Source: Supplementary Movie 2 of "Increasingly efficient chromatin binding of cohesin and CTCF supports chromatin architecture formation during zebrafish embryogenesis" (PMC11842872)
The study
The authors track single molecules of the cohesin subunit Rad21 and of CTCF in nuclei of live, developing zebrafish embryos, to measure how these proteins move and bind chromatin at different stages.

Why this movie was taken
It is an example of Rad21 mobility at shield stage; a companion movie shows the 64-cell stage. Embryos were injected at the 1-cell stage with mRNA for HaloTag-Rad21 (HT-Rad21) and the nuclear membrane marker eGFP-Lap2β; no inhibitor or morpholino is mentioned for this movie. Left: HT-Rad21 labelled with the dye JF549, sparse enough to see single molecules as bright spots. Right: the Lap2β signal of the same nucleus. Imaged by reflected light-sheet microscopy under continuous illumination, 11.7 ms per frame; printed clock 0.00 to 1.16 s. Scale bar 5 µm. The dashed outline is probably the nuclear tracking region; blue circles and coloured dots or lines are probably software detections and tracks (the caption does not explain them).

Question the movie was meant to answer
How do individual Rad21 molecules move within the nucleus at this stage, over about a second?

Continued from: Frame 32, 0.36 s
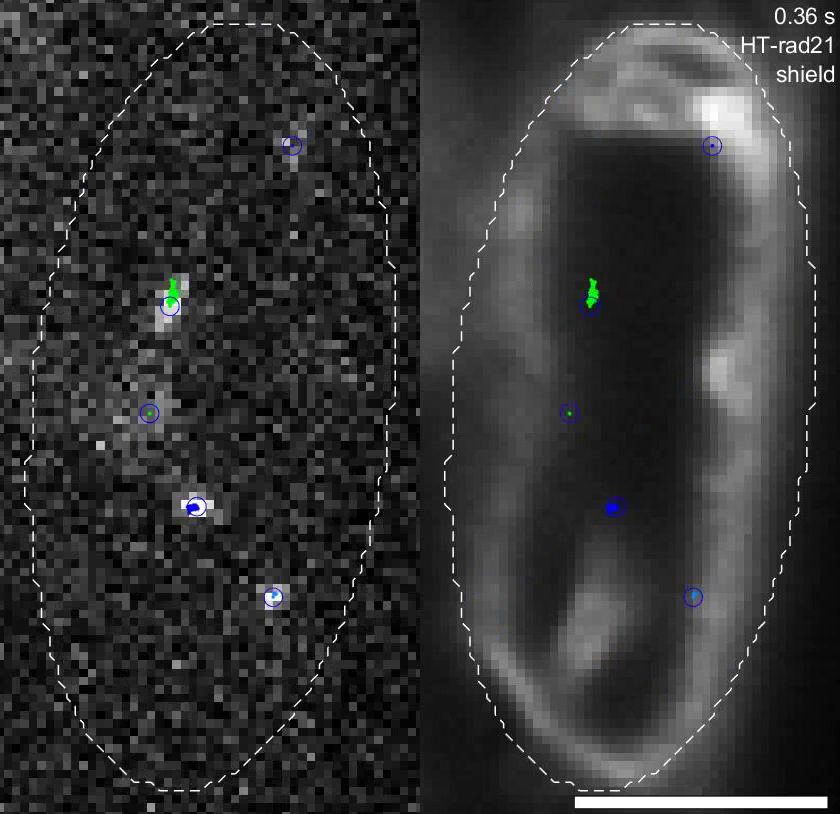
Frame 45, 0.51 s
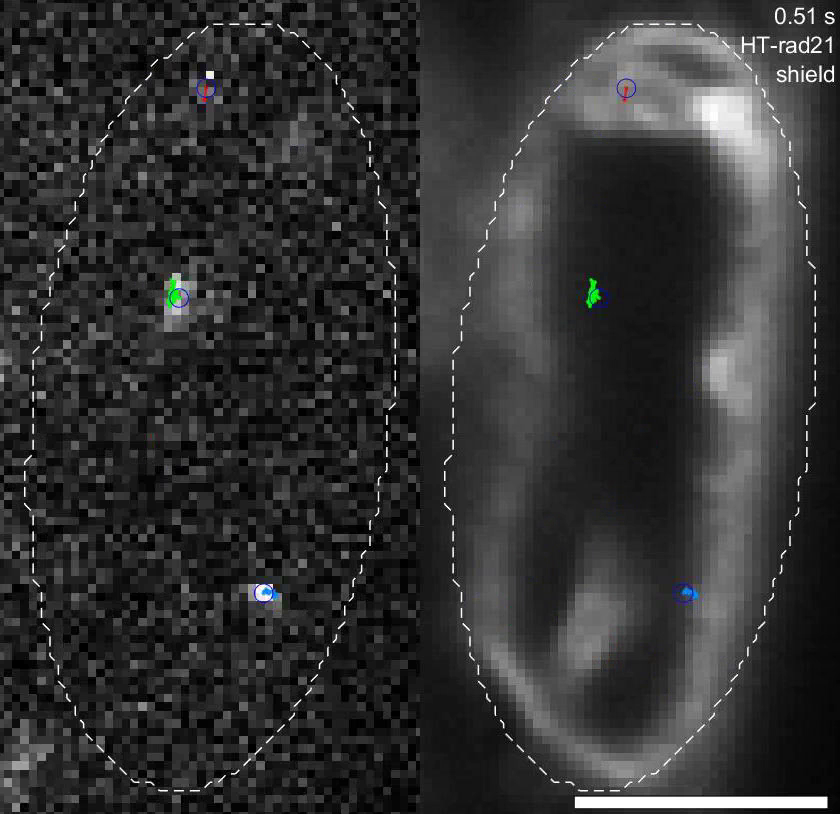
A diffuse Rad21 signal turns into a locally held one, the clearest hint so far of a molecule slowing at chromatin. The mid-nuclear haze seen at 0.36 s gathers into a spot about 0.5 µm away by 0.39 s and brightens by 0.41 s. Until 0.49 s, the spot shifts back and forth within roughly 0.4 µm, then is gone by 0.51 s. A brief chromatin contact would fit, but so would a loosely confined molecule drifting through focus.

The Rad21 near the lower right envelope goes dark for one frame at 0.42 s and relights in the same place at 0.43 s. A dye that blinks while its cohesin stays put would do this, which makes blinking a more credible cause of the earlier gap at this site. Since relighting it has persisted for about 200 ms and ends only some 0.2 µm inward, consistent with riding slowly moving chromatin.

The last clearly confined original, in the lower mid-nucleus, stays bright and compact to 0.46 s and is absent at 0.47 s. Loss without prior drift again favours bleaching, so about 460 ms is only a minimum residence. The upper mid-nuclear Rad21 still fluctuates around its site, now past 500 ms.

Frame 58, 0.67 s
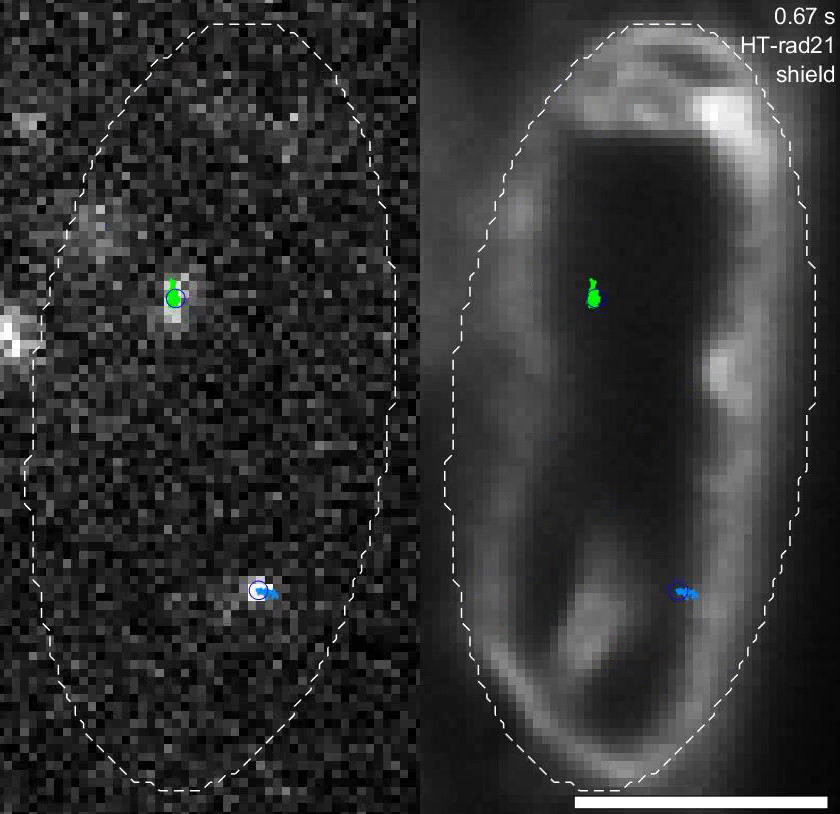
Two locally held Rad21 molecules persist throughout this interval, showing that some remain confined for hundreds of milliseconds, as chromatin-bound cohesin should. The upper mid-nuclear molecule, which earlier fluctuated around its site, now stays within about 0.1 µm; at roughly 670 ms, it is the longest continuously followed molecule. Its signal still elongates at times, so some movement within the exposure or change of focus remains possible.

The Rad21 near the lower right envelope, tracked for about 350 ms since it relit, shifts another 0.1 µm inward by 0.56 s and then holds. This probably reflects slow local chromatin motion, since the upper mid-nuclear molecule does not shift the same way and free Rad21 would usually travel farther.

A diffuse signal comes and goes at the upper left envelope, while bright, smeared particles appear just outside. Mobile Rad21 is possible, but aggregates or out-of-focus signal could look alike, and no nuclear entry can be traced. No new confined molecule appears, consistent with a dwindling supply of unbleached label.

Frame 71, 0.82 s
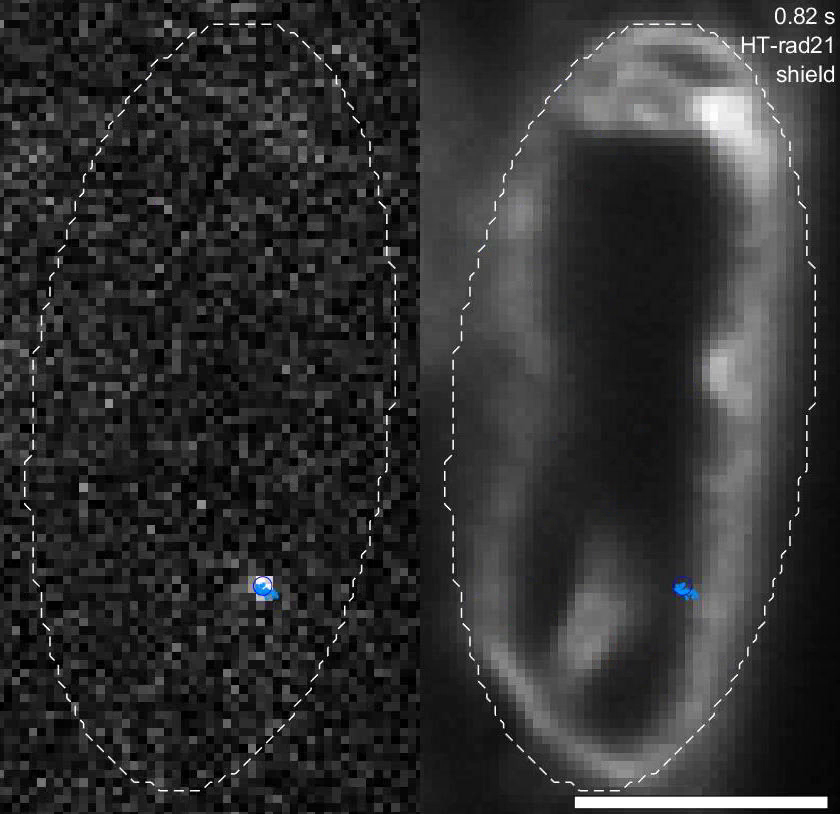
Free-moving Rad21 is now seen most clearly, crossing the upper nucleus while bound-looking molecules stay put. The diffuse signal at the upper left envelope at 0.67 s becomes a bright smear about 0.7 µm inward by 0.69 s. Probably the same molecule then runs through the Lap2β-free interior in steps of roughly 0.25-0.8 µm, turning toward the nuclear top, and is lost after 0.75 s, by leaving focus or bleaching. It passes within about 1.4 µm of the confined upper mid-nuclear Rad21, which barely moves, so local viscosity alone is unlikely to hold that one. Its start over the blurred rim could mean import, but a molecule already inside would look the same.

The upper mid-nuclear Rad21 lasts to 0.78 s, shows at most a faint smear at its site at 0.80 s, and is gone by 0.81 s; bleaching, defocus or release all fit. The lower right molecule remains within about 0.1 µm, now followed for roughly 500 ms since it relit, consistent with chromatin binding.

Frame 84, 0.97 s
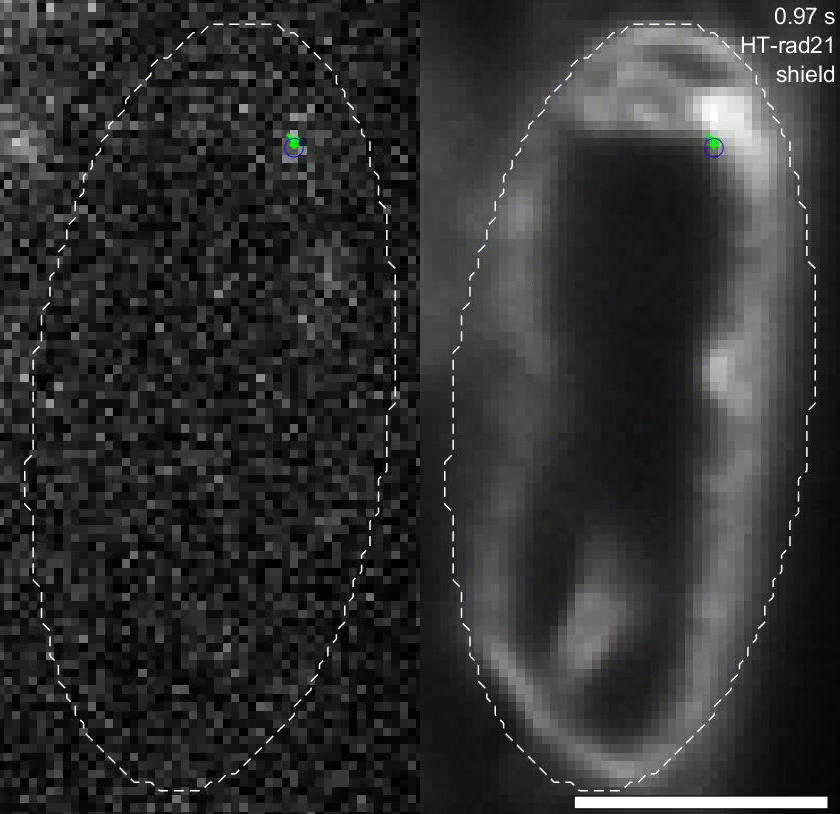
The last long-held Rad21 is lost, while a mobile one appears at the nuclear edge. The lower right molecule, dimmer than before, stays within about 0.15 µm of its mean position through 0.95 s, then is gone at 0.96 s. Loss without drift again favours bleaching, so its roughly 630 ms since relighting is a minimum residence.

Along the right envelope, a spot with a smeared tail at 0.95 s becomes haze nearly 1 µm away by 0.97 s, probably mobile Rad21.

A weak spot is tracked beside the Lap2β fold near the upper right envelope from 0.85 s and stays within roughly 0.3 µm to 0.97 s. The signal at this place has held almost the same level since about 0.25 s, so a molecule newly settling on chromatin is unlikely. It lies over one of the brightest Lap2β patches and is more likely steady background or a deeper, immobile source, since other bright parts of the rim show no such signal. Outside the nucleus, a bright particle approaches the outline by 0.89 s, blurs and is next seen farther out, so no import is shown.

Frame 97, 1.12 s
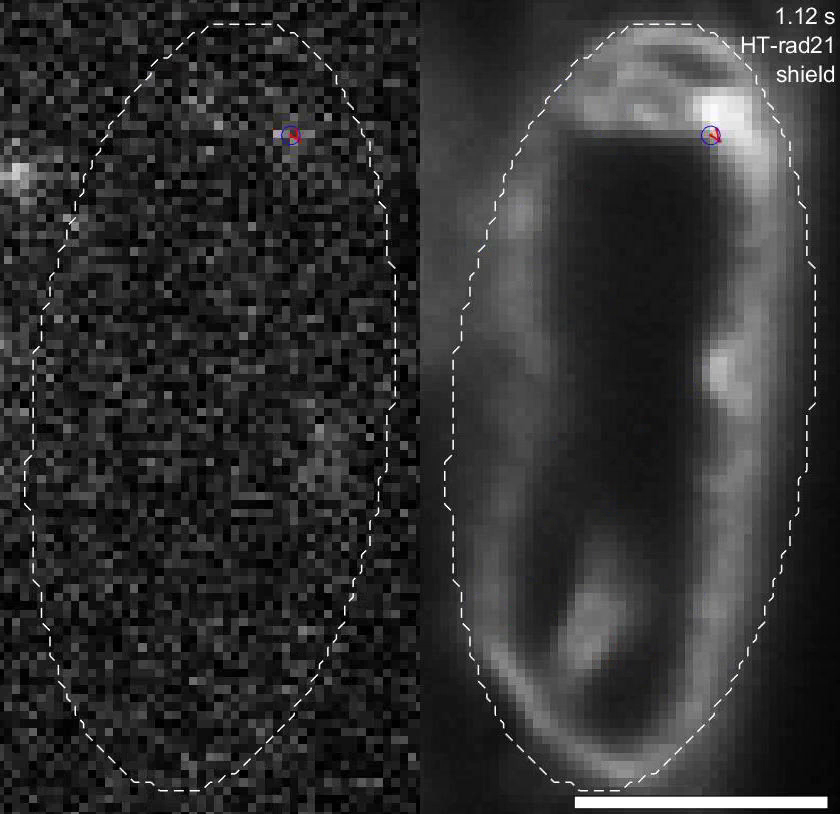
One Rad21 molecule roams through the upper nucleus, far faster than chromatin could carry it. The diffuse signal by the right envelope gathers into a bright but smeared spot by 0.99 s, then moves inward by roughly 0.5 µm and a further 0.9 µm by 1.05 s, and is then lost. This fits unbound Rad21 diffusing in and out of focus, since a chromatin-held complex would be unlikely to travel over a micrometre in 60 ms. It starts over the blurred Lap2β rim, so import cannot be separated from movement within the nucleus.

The weak spot beside the upper right fold says little about binding. Its track jumps about 0.45 µm at 1.02 s and a new track sits near the old site from 1.05 to 1.12 s, but the light there keeps its long-standing level, so the jump is most simply a detection error on steady background. Outside the nucleus, the bright particle moves quickly, pauses near the outline from 1.05 to 1.10 s, then dims without crossing.

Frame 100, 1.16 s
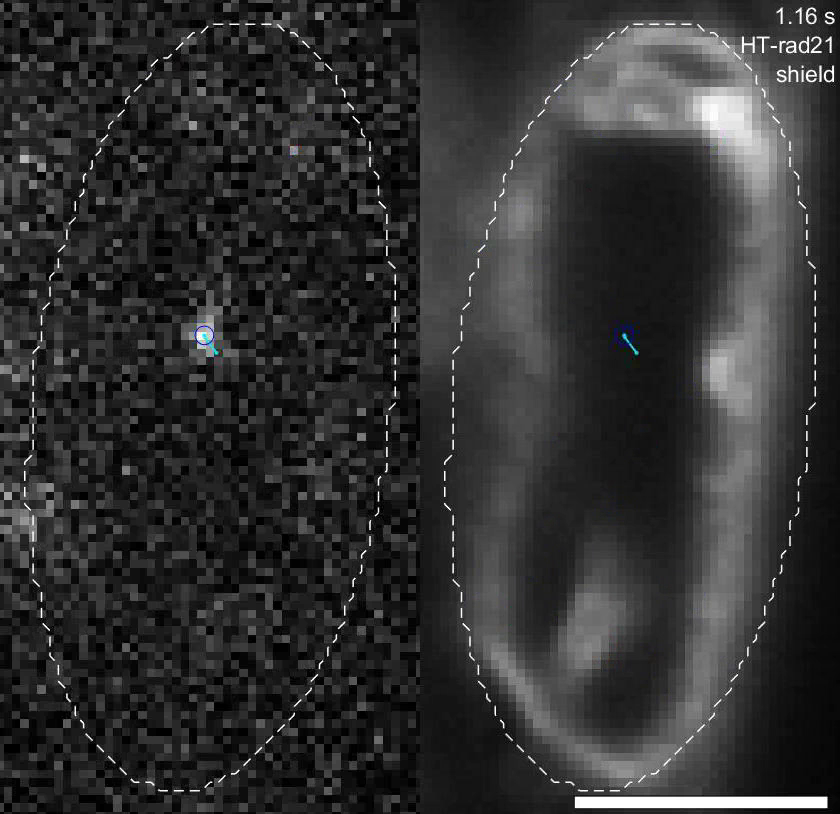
The movie ends with a newly visible Rad21 that may be slowing at chromatin in the Lap2β-free interior. Nothing stands out there at 1.12 s, but at 1.13 s a bright signal appears, stretched over about 0.6 µm, as if the molecule moved within the exposure. Its track shifts about 0.4 µm by 1.15 s, then less than 0.1 µm by 1.16 s, although a faint tail remains. Arrival into focus followed by chromatin contact would fit, but so would a confined molecule leaving a dark state, with the first position poorly localized. One small step cannot establish binding.

The weak spot beside the upper fold is no longer detected after 1.13 s, but its signal falls only to the lower end of its usual flicker, so no release can be read from it. Outside, the bright particle dims away without crossing.

Over 1.16 s, then, Rad21 shows locally held molecules alongside fewer visible roamers; continuous illumination probably limits how long each can be followed, so chromatin residence stays unmeasured.

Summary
In this nucleus of a shield-stage zebrafish embryo, Rad21 shows two broad behaviours, consistent with cohesin held on chromatin and Rad21 diffusing through the nucleoplasm. At 0.00 s about 17 Rad21 detections are scattered through the nucleus. Eight molecules stay within about 0.12 µm to 0.12 s, too confined for free diffusion and as expected if they ride on chromatin. Four remain clearly confined at 0.20 s, one of these to 0.46 s, and a looser, fluctuating original can be followed to 0.78 s. Most vanish abruptly without first drifting, so bleaching or blinking explains the decline better than mass release.

Fewer Rad21 molecules roam. One wanders locally at lower left from about 0.18 s and slows by 0.28 s, others cross the upper nucleus at 0.69-0.75 s and move in from the right envelope at 0.99-1.05 s, and one haze condenses by 0.39 s, possibly as a molecule caught chromatin. The confined molecules share no common drift, so whole-nucleus movement does not explain these steps; the Lap2β view is one still image and cannot test it.

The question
The movie answers the question partly. Individual Rad21 molecules either jiggle within about 0.1-0.2 µm for hundreds of milliseconds, probably on chromatin, or travel up to about 0.8-0.9 µm between positions and soon leave view. In mouse stem cells free Rad21 diffuses at about 1.5 µm²/s (PMC5446243), or some 0.26 µm per frame here, so the confined ones move far too little to be free. Frames from 0.00 to 0.20 s show confinement best, and 0.67 s shows two molecules still held. Roaming is clearest at 0.69-0.75 s and 0.99-1.05 s. Possible switching at 0.36-0.49 s remains ambiguous. Bound fractions and residence times cannot be read from this one nucleus, because fast molecules blur, bleaching shortens tracks and links sometimes switch; in mouse cells bound cohesin stays for about 22 min (PMC5446243). Roamers may be free cohesin, or HT-Rad21 made in excess of its ring partners. Stage differences need the companion movie.

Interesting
1. Rad21 returns to the same site near the lower right envelope. A molecule vanishes after 0.21 s, and one relights about 0.05 µm away at 0.32 s, then goes dark again for a single frame at 0.42 s. One blinking dye would explain both and extend the hold to about 0.95 s, but the spot returns at only about 60% of its brightness, so confidence is low to moderate. A second labelled cohesin at a shared site could look alike. Fixed-cell blinking controls and two-colour Rad21 labelling would separate them.

2. Rad21 at lower left roams within 1 µm, then stays within 0.3 µm (0.20-0.35 s). This could be local searching with brief chromatin contacts, or crowding. Confidence is low; compare many tracks with HaloTag-NLS and after Nipbl depletion.

3. Several confined Rad21 molecules overlie the Lap2β rim, possibly on peripheral chromatin. Confidence is low, because the rim is blurred, obliquely cut and shown as a still image. Two-colour 3D tracking with a lamina-chromatin marker would test enrichment.

